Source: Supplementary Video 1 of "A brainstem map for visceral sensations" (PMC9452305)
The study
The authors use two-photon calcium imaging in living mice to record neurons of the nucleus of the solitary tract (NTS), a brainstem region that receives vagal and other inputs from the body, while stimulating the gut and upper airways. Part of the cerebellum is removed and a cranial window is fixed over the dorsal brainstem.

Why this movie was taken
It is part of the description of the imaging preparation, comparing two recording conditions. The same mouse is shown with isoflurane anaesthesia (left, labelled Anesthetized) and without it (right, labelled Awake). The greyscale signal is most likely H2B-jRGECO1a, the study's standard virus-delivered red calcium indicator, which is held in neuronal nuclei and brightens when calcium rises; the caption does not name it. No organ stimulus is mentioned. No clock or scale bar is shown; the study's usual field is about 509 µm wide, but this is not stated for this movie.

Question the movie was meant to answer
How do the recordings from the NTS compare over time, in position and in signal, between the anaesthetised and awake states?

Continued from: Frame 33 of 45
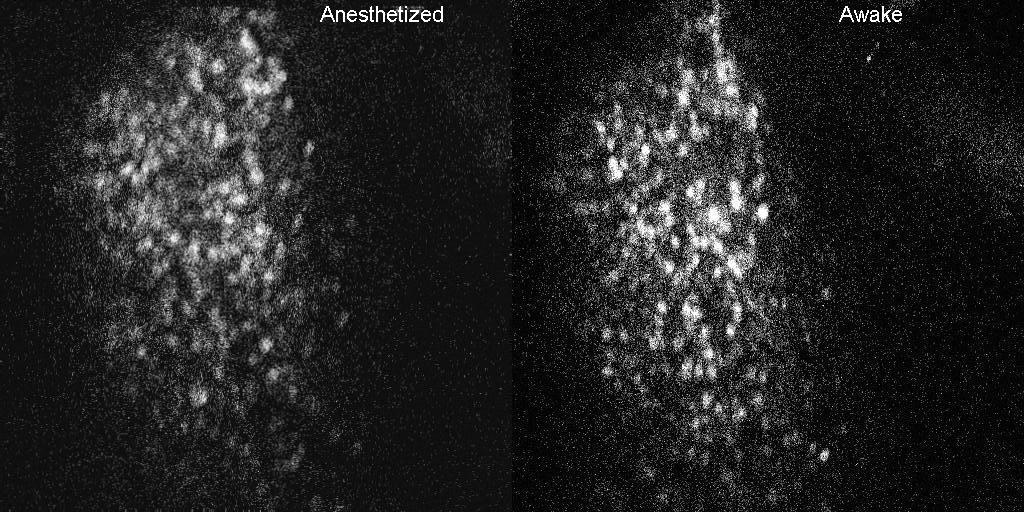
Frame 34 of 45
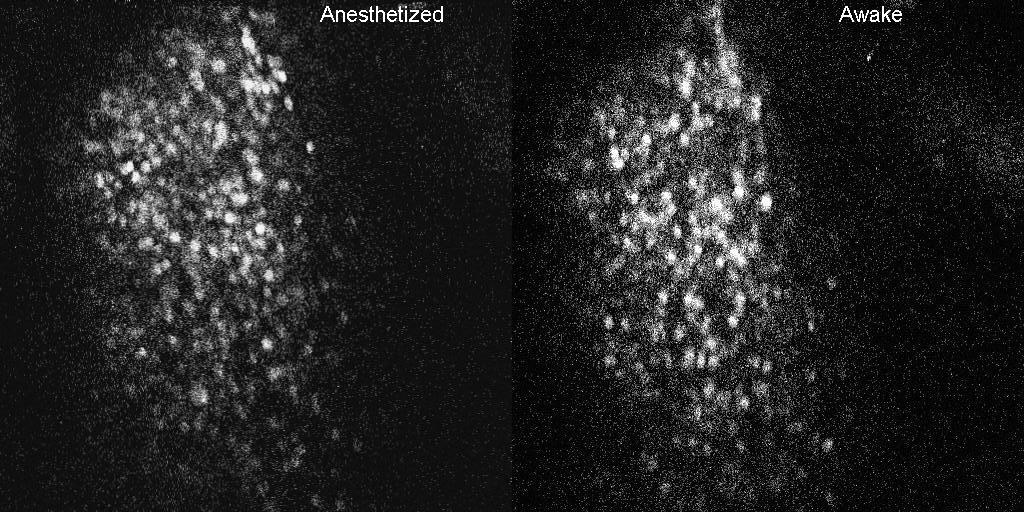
The awake brainstem reverses and carries the NTS neurons about one nuclear width back toward the dense end, undoing roughly half of the recent slide. The bright flank nucleus, the cluster on the opposite flank and cells in the tail all move almost equally along the long axis, with their neighbours preserved. The sharp flank also moves slightly farther outward than the opposite flank, partly relaxing the narrowing seen before. This reversal makes the slide look less like steady settling and more like one phase of a back-and-forth motion, perhaps elastic rebound or breathing, although one step cannot establish a rhythm.

A few awake nuclei near the dense end and centre fade while scattered others brighten or become more compact. That mixed pattern fits a small depth change at least as well as separate calcium responses.

Under isoflurane, the neurons regain compact outlines in place after the smear, as before. The flank group brightens along with cells elsewhere, so sharpness again explains it without requiring a local calcium rise.

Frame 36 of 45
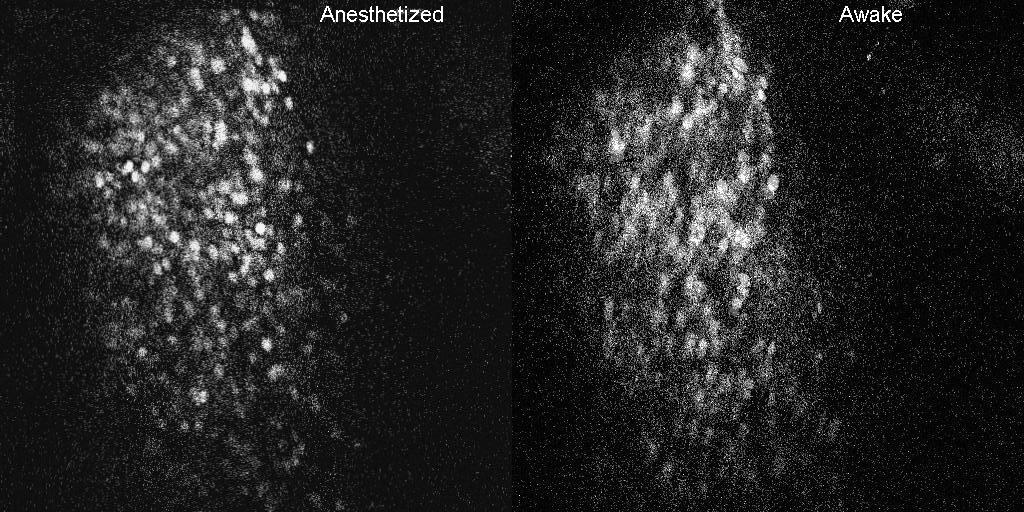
The awake brainstem pauses, then moves again toward the dense end, so the last reversal looks less like a regular back-and-forth and more like one stage of an uneven movement. The NTS neurons first hold almost exactly in place with crisp outlines. In the second step the bright flank nucleus shifts one and a half to two nuclear widths lengthwise and somewhat less than one outward. The cluster on the opposite flank travels nearly as far lengthwise but hardly sideways, so the tissue widens slightly again. A shift toward the dense end came before both large excursions, so another effort may be starting, though its cause remains unseen.

Many central and opposite-flank nuclei become lengthwise streaks, some apparently doubled, while several near the sharp flank stay more compact. Movement during imaging, with some defocus or uneven deformation, explains this shared dimming better than calcium falling.

Under isoflurane, the neurons hold their places and stay about equally sharp; no cell shows a distinct response.

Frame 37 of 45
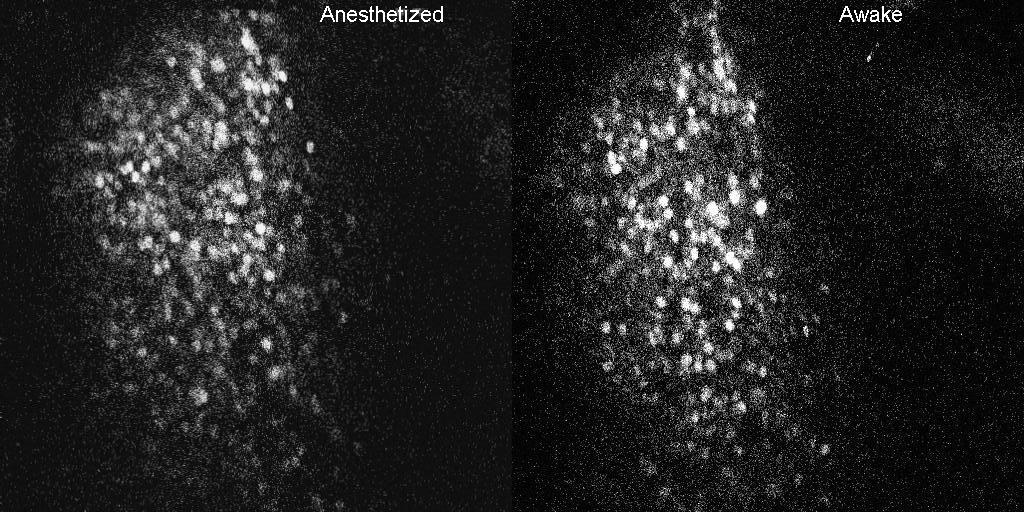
The awake brainstem springs back toward the sparse tail, so the shift I suspected might begin another large effort was a short excursion that has reversed, at least for now. The bright flank nucleus returns by about two nuclear widths lengthwise and one inward. The cluster on the opposite flank travels about as far lengthwise but hardly sideways, so the slight widening is undone, as expected if soft tissue deforms elastically.

The streaked central and opposite-flank nuclei collapse into compact, separate cells, and neurons throughout the population, including the tail, regain contrast together. This again fits movement slowing and the layer returning to focus, not a synchronous calcium rise. Some nuclei now look especially bright, but with the preceding smear as the only comparison, individual calcium responses cannot be inferred.

Under isoflurane, the neurons hold position and sharpness, and the flank group stays bright, with no distinct new response.

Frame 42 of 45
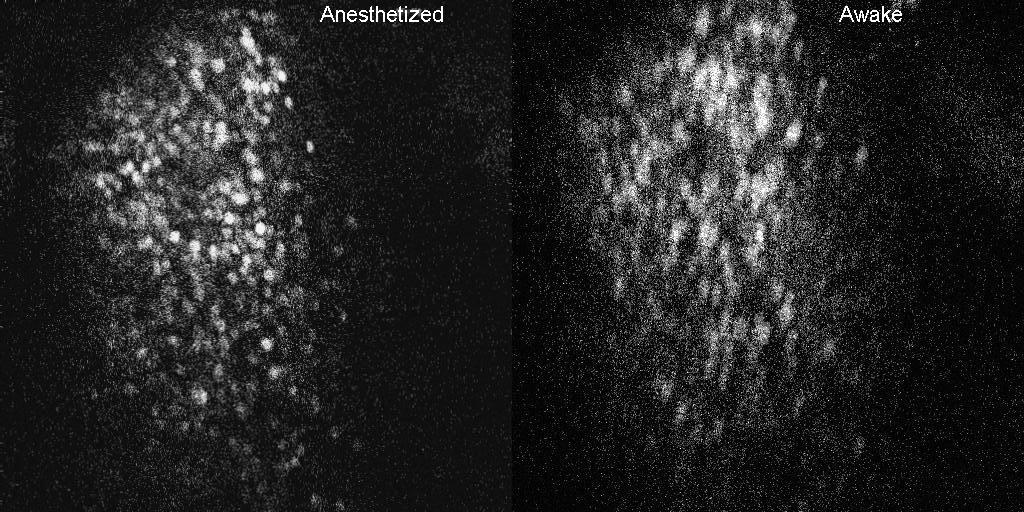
The awake brainstem holds still, then breaks into another vigorous movement. Through most of this interval the NTS neurons stay within a fraction of a nuclear width of their places. The bright flank nucleus fades and returns once as its neighbours soften and sharpen, so a small movement explains this better than a calcium transient. The whole population then smears lengthwise into streaks and jumps about seven nuclear widths toward the dense end, with cells by the sharp flank moving about three widths outward and those on the opposite flank only one. The smeared neurons form the same constellation, in nearly the same place, as at the height of the last large excursion, so the brainstem is pushed along much the same path again. No creep precedes this jump, so my suggestion that a small shift leads into large excursions does not always hold. A sudden neck movement, swallow or strain is plausible but unseen, and calcium in single cells is again unreadable.

Under isoflurane, the neurons smear once and recover in place, probably with a breath. The flank group fades and returns with bright cells elsewhere, so no separate calcium change is evident.

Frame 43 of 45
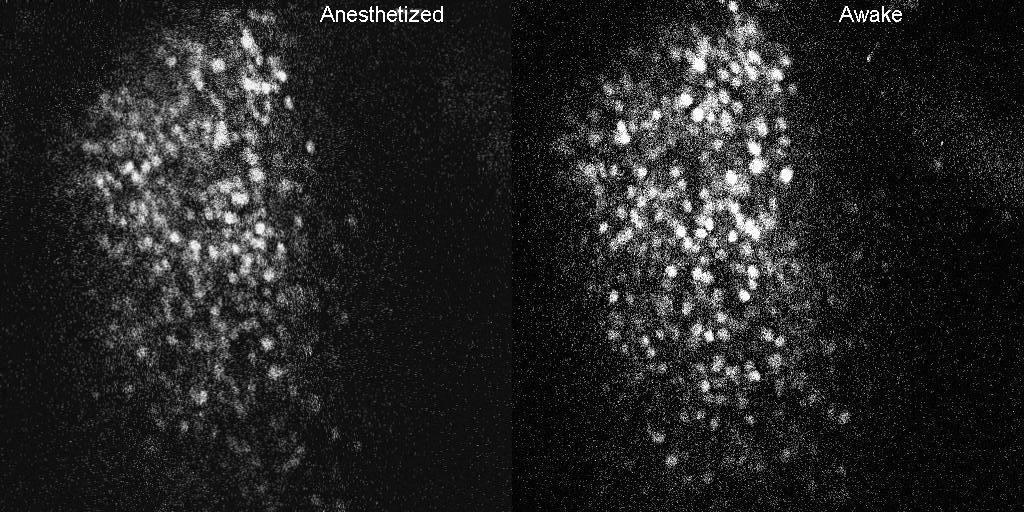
The awake brainstem recoils toward the sparse tail and slows enough for its NTS neurons to be resolved again. The bright flank nucleus, the pair beside it, a cluster on the opposite flank and cells in the tail all return by roughly four nuclear widths lengthwise and less than one inward. That nearly uniform shift means the tissue is carrying the same cells as a block. The flank nucleus has undone only part of its seven-width jump, so the rebound may be unfinished or the brainstem may be settling in a new position.

Streaks collapse into compact nuclei together, while a bright cell well beyond the sharp flank disappears instead of moving with the others. Slower movement and a return to another depth explain this better than synchronous calcium rises.

Under isoflurane, the neurons smear slightly in place, as before. The flank group stays bright while central nuclei soften, but shows no distinct calcium response.

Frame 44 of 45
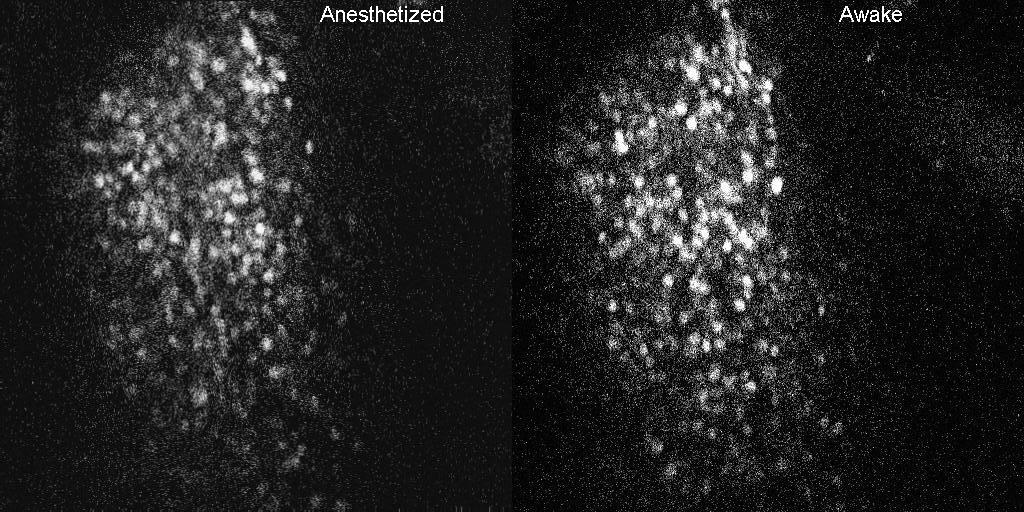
The awake brainstem continues its recoil toward the sparse tail, but more slowly: the NTS neurons move only about one nuclear width lengthwise after roughly four in the previous step. This supports the unfinished-rebound reading over a new resting position, as expected from soft tissue relaxing after a brief effort. The bright flank nucleus also moves nearly one width inward, while the cluster on the opposite flank hardly moves sideways, so the tissue narrows or shears slightly again. Most bright nuclei keep their neighbours. A cell well beyond the sharp flank travels with the flank nucleus and becomes clearer, while others along that edge dim or become thinner. A small depth change or residual movement explains this mix at least as well as separate calcium changes.

Under isoflurane, neurons through most of the field stretch slightly lengthwise in place, as in the earlier recurring smears, so another small breath is likely. No distinct calcium response emerges.

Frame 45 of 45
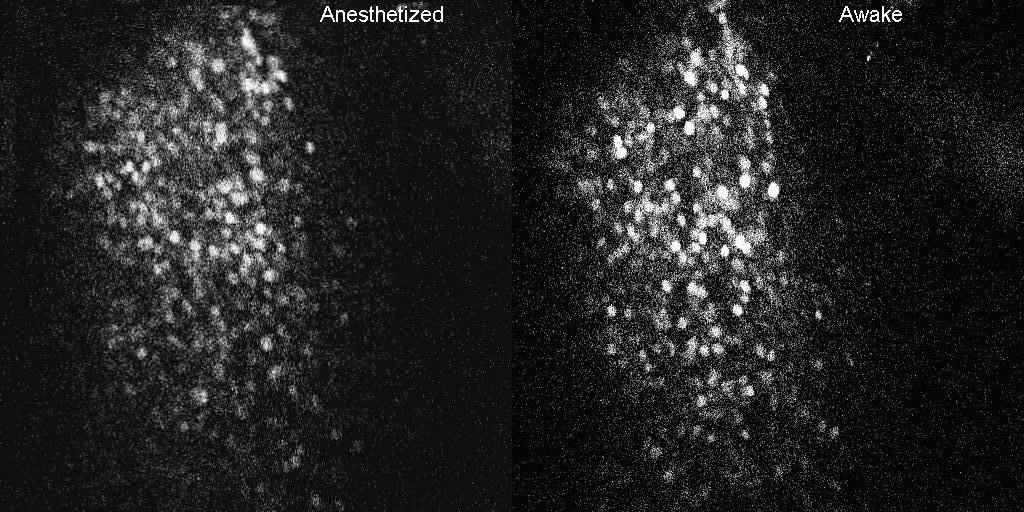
The awake brainstem is almost at rest: its NTS neurons creep about half a nuclear width further toward the sparse tail, after roughly four widths and then one. This slowing along one direction strengthens the unfinished-rebound reading, as expected of soft tissue relaxing after an effort. The bright flank nucleus also moves a third of a width or so inward while the opposite-flank cluster hardly moves sideways, so slight narrowing continues. Most nuclei keep their neighbours and become more compact. A central cell becomes clearer, but residual movement or depth could explain that as well as calcium.

Under isoflurane, the stretched neurons become more compact again in place, and the flank group recovers with them. Since the start of the movie the anaesthetised nuclei have lost about a tenth of their contrast, more in the tail and toward the outer edges than in the centre; slow focus drift or bleaching could do this, as could falling calcium.

Across the movie, NTS neurons stay resolvable in both states, but waking adds bouts of large, mostly reversible movement, sometimes with depth changes. No neuron shows an unambiguous calcium response, so these frames cannot settle whether isoflurane alters NTS activity.

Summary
The NTS receives vagal and other signals from internal organs and drives reflexes such as swallowing. When its neurons fire, calcium enters and brightens a nuclear indicator, probably H2B-jRGECO1a, so each cell is seen as a compact nucleus. No clock is shown, so times are frame numbers.

Under isoflurane, the same neurons keep their places from frame 1 to 45. They smear lengthwise briefly about every five frames (13–14, 19, 24, 28, 33, 38–39, 44), probably with breathing, and recover. Their contrast also falls by about a tenth over the movie, mostly in the tail and outer edges.

In the awake animal, the brainstem rocks by one or two nuclear widths at first (1–11), then alternates between quieter spells (15–25, 37–41) and bouts of displacement (12–13, 27–31, 42–45). The three largest carry it five to seven nuclear widths toward the dense end and return it over one to a few frames, which suggests elastic tissue pushed by an effort. The authors describe such displacement when an awake mouse moves its neck; no cause is visible here. Some nuclei also leave focus, indicating tilt or depth changes. Neurons end about one to two nuclear widths sideways of their starting positions, but the last recoil is still under way; after the earlier bouts much of a similar offset disappeared (13–23, 31–41).

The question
The movie answers the question partly. For position, the answer is clear: anaesthetised NTS neurons overlie themselves in frames 1, 13, 28, 36 and 45, with only small, brief smears. Awake neurons move together through repeated excursions (12–13, 27–31, 42–43), yet many return with recognisable neighbours and are resolvable in quiet spells.

For signal, the answer is weak. Awake brightness changes largely with smear and depth (36 to 37), and anaesthetised brightness also changes with sharpness. After the first large excursion the typical awake nucleus is 10–20% brighter even in the quiet spell, but depth and calcium cannot be separated. In the study's companion movie, stomach stretch makes groups of nuclei brighten clearly in stable tissue; no response as clear is found under isoflurane here, without a stimulus. Display gain may differ between the two states, so the movie cannot show whether isoflurane alters NTS activity.

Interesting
1. The awake NTS widens with each push. At the peaks (12, 27, 42) cells by the sharp flank move outward about three times as far as those opposite. About 5% of extra width remains soon after a bout (31, 45), and roughly half of it is gone by the quiet spell at 37–41, so it relaxes rather than lasts. Soft-tissue strain or tilt could cause it. I am fairly sure of the widening, less of its cause. Volumetric imaging with a static structural label would test it.

2. The three largest excursions reach nearly the same view of the same neurons and fall 15 frames apart (12, 27, 42), with a smaller one between (30). They may mark a repeated effort such as a neck movement or swallow. I am confident of the shared path; two intervals are too few to claim a rhythm. Recording neck and throat muscle activity, breathing and video together would test it.

3. A nucleus on the awake sharp flank becomes about twice as bright at the first large excursion (11 to 12) and stays bright in sharp frames to the end, while many others brighten less and some dim. This could be a sustained calcium rise, but a change in depth or tilt is more likely. My confidence in a calcium rise is low. Co-expressing a calcium-insensitive nuclear label and taking ratios would separate them.

